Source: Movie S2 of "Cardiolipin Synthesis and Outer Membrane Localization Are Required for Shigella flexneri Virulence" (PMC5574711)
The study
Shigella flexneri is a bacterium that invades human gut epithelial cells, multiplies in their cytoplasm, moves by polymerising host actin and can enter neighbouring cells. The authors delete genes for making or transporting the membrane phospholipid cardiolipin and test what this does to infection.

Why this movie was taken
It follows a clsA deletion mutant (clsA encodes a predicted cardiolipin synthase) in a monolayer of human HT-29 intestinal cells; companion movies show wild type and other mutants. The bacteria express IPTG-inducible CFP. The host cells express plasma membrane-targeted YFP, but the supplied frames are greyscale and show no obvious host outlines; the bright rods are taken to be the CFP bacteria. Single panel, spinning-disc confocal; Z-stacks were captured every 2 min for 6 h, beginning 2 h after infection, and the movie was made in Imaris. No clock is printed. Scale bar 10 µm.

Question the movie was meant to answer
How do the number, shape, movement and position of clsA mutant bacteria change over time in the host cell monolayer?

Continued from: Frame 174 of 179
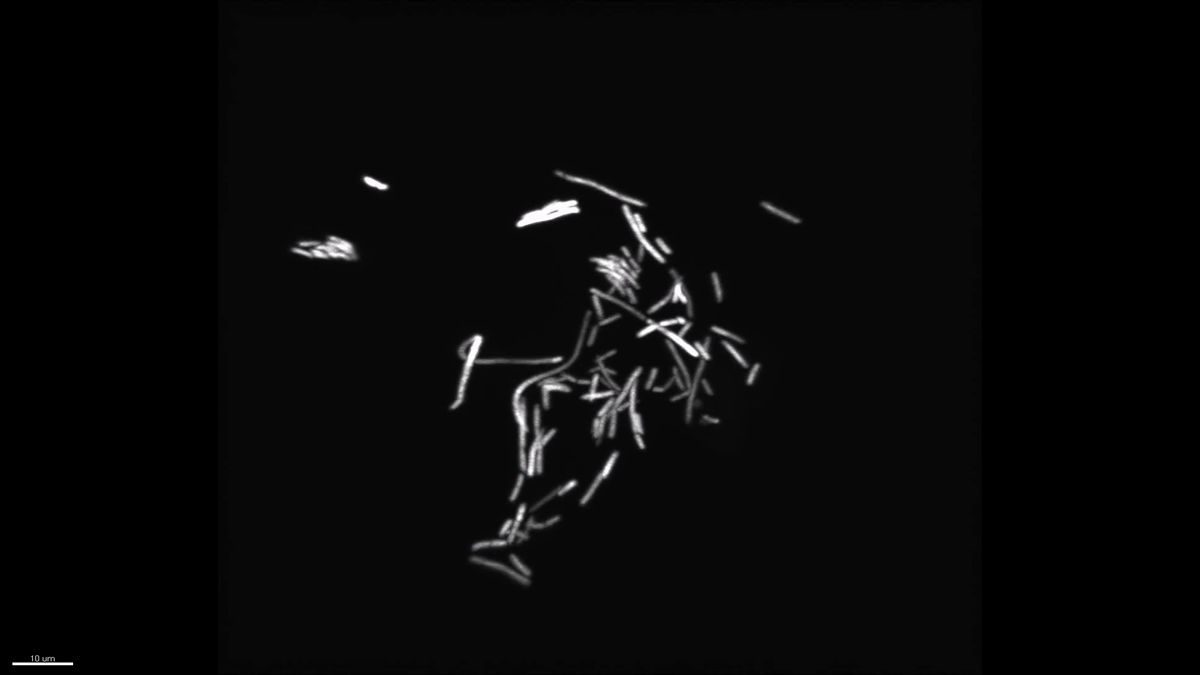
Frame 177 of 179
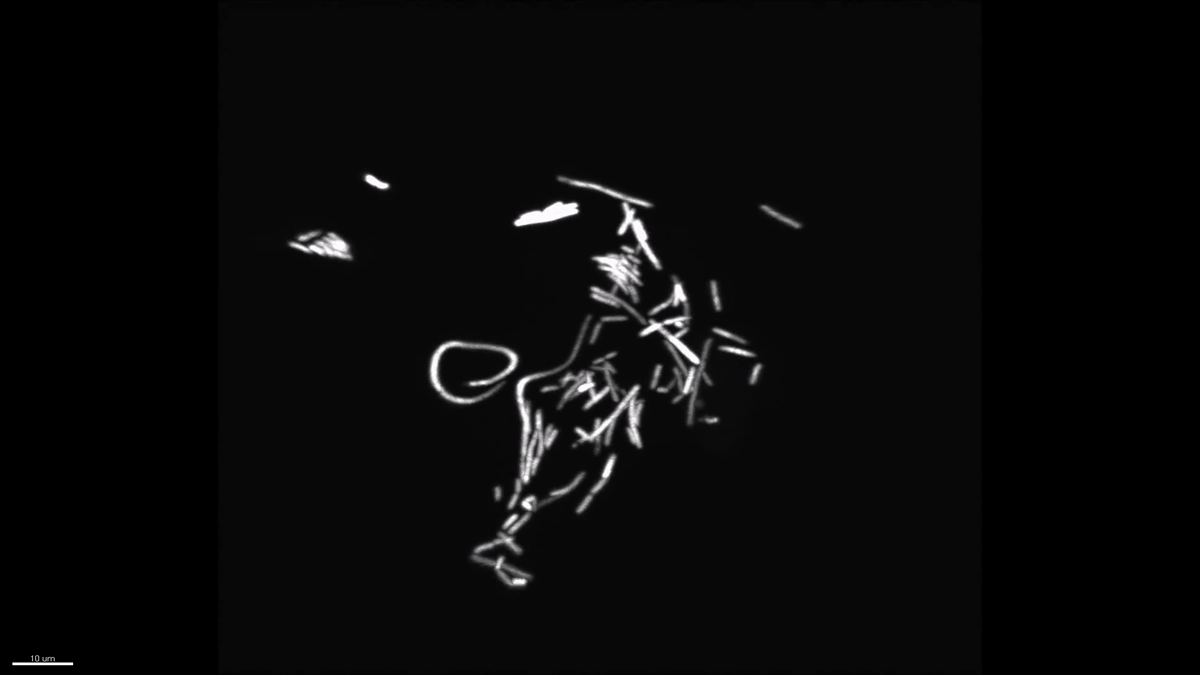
The *clsA* filament stops folding over itself and relaxes into a wide loop. Over 6 min the sharply kinked, crossing loop grows to about 14 by 10 µm. The end that had pressed against the second long body first barely moves, then retreats about 4-5 µm every 2 min. The other tip slides in steadily at about 1 µm/min and ends inside the ring. Stored bending is probably spreading out as the obstructed end comes free, perhaps with actin still pushing that end, though none is labelled. Now laid out almost flat, the filament measures about 40 µm without a gap. Some of the gain since the earlier ring of about 33-35 µm may therefore be real growth.

The second long body keeps its bend after the filament leaves, so the filament was not holding it there; a host boundary may be.

Short rods in the lower and central groups reshuffle, some tilting toward end-on, while the upper clump and left raft stay put. No division is clear.

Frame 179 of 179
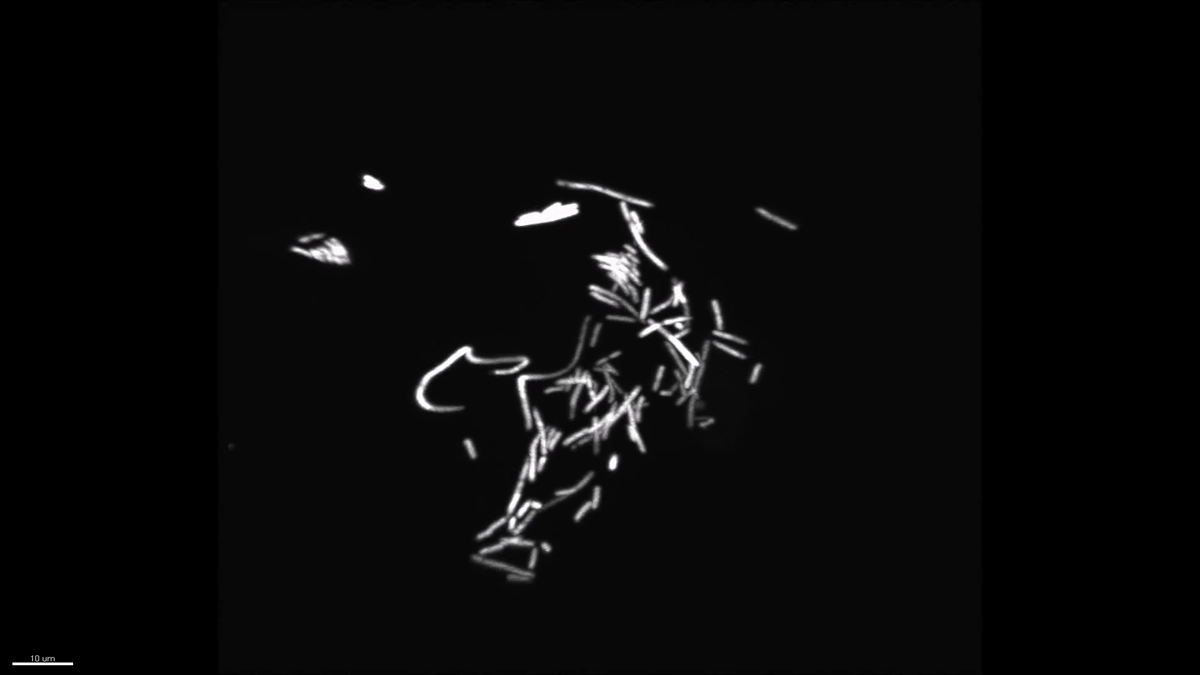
The *clsA* mutants end the movie, about 8 h after infection, still motile, with one filament undivided. Over 4 min its loop opens: the lower end retreats about 8 µm, while the hooked tip slides roughly 1 µm/min toward its own bend and the crown folds into a sharp kink. Probably actin is again driving that tip against a restraint, buckling the body, though neither is visible. The filament measures about 40 µm midway, then less as it kinks, without a CFP gap.

Separation continues elsewhere. A row of three end-to-end rods below the central group breaks up within the last 2 min, probably late-separating sisters. The lower limb of the second long body also resolves into separate rods and its bend sharpens to a corner, so the second filament I suggested was probably at least partly aligned or chained rods.

A short rod leaves the lower group, covering about 6 µm, then 3 µm. Thus growth, septation and dispersal persist without *clsA*, with filamentation in a minority. In the companion wild-type movie the bacteria cover almost the same total area by now but remain short rods, so clsA loss probably hampers division more than growth; cell-to-cell spread still needs host outlines.

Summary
*Shigella* lacking *clsA* grows, divides and moves in bursts in the HT-29 monolayer, probably by host actin polymerisation. About 2 h after infection, CFP marked two or three dim bodies; within 8 min one travelled some 22 µm, and first septations followed within 40 min. About 16 bodies were present by 4 h 30 min and 33 by 5 h 15 min, so numbers doubled roughly every 45 min, though arrivals from other depths may contribute. By 5 h 10 min one undivided filament had reached about 18 µm; it abruptly lost most of its CFP, crumpled, and left a bounded haze, probably by lysing in the host cytosol. By 6 h there were about 50 bodies and delayed septation was evident. A second filament grew from about 11 µm at 5 h 15 min to roughly 40 µm by 8 h without visibly splitting, bending, looping and sliding through its own folds, while other rods still separated into sisters. Short rods kept dispersing, but the upper clump and left raft stayed almost fixed.

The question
The movie answers most of it. Numbers rise from two or three to well over 50 (frames 1, 75, 98, 121); later overlap prevents a reliable count. Shape diverges: most bacteria remain rods, while a minority elongate (75 to 95; 98 to 179), although some other long bodies resolve into aligned or chained rods. In the companion wild-type movie total bacterial area rises almost equally, yet isolated bodies stay near 3 µm and hardly any exceed 9 µm, against a median of 4-5 µm and roughly a sixth or more above 9 µm here from frame 98. The defect therefore looks like division rather than growth, with one movie per strain as the limit. Motility is present from the start (2 to 5, 42 to 45) and persists (146 to 148, 179), whereas packed groups barely move (163, 179). Position expands from one focus to outposts tens of micrometres away, much as in wild type; the companion *pbgA* mutant stays in compact groups. Entry into neighbouring cells is likely but unproven without host membranes.

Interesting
First, filaments grow while nearby mutants divide, and one appears to lyse (95 to 100): its CFP more than halves in 2 min as haze appears. Low cardiolipin may misplace division proteins and weaken the envelope. The dimming and haze are clear; lysis is probable, and its cause is a guess. Labelled FtsZ, a membrane-impermeant dye and *clsA* complementation would test this.

Second, the surviving filament slides through a nearly stationary bend at about 1.2 µm/min (166 to 174). One end may be driven by actin against an obstacle. The sliding is clear in projection; the motor is a guess. Imaging LifeAct and IcsA, with Arp2/3 inhibition, would show whether actin drives it and from which site.

Third, the upper clump descends from a rod that arrived at frames 61 to 63, parked and multiplied, and it stays bright and compact. Its members may have lost polar IcsA, be trapped in a vacuole or protrusion, or be caged by septins, which in other work recognise dividing *Shigella* partly through cardiolipin [PMC6526865]. Its immobility is clear and its ancestry well supported. IcsA, septin and host membrane imaging plus galectin-3 would separate these, with wild type for comparison.

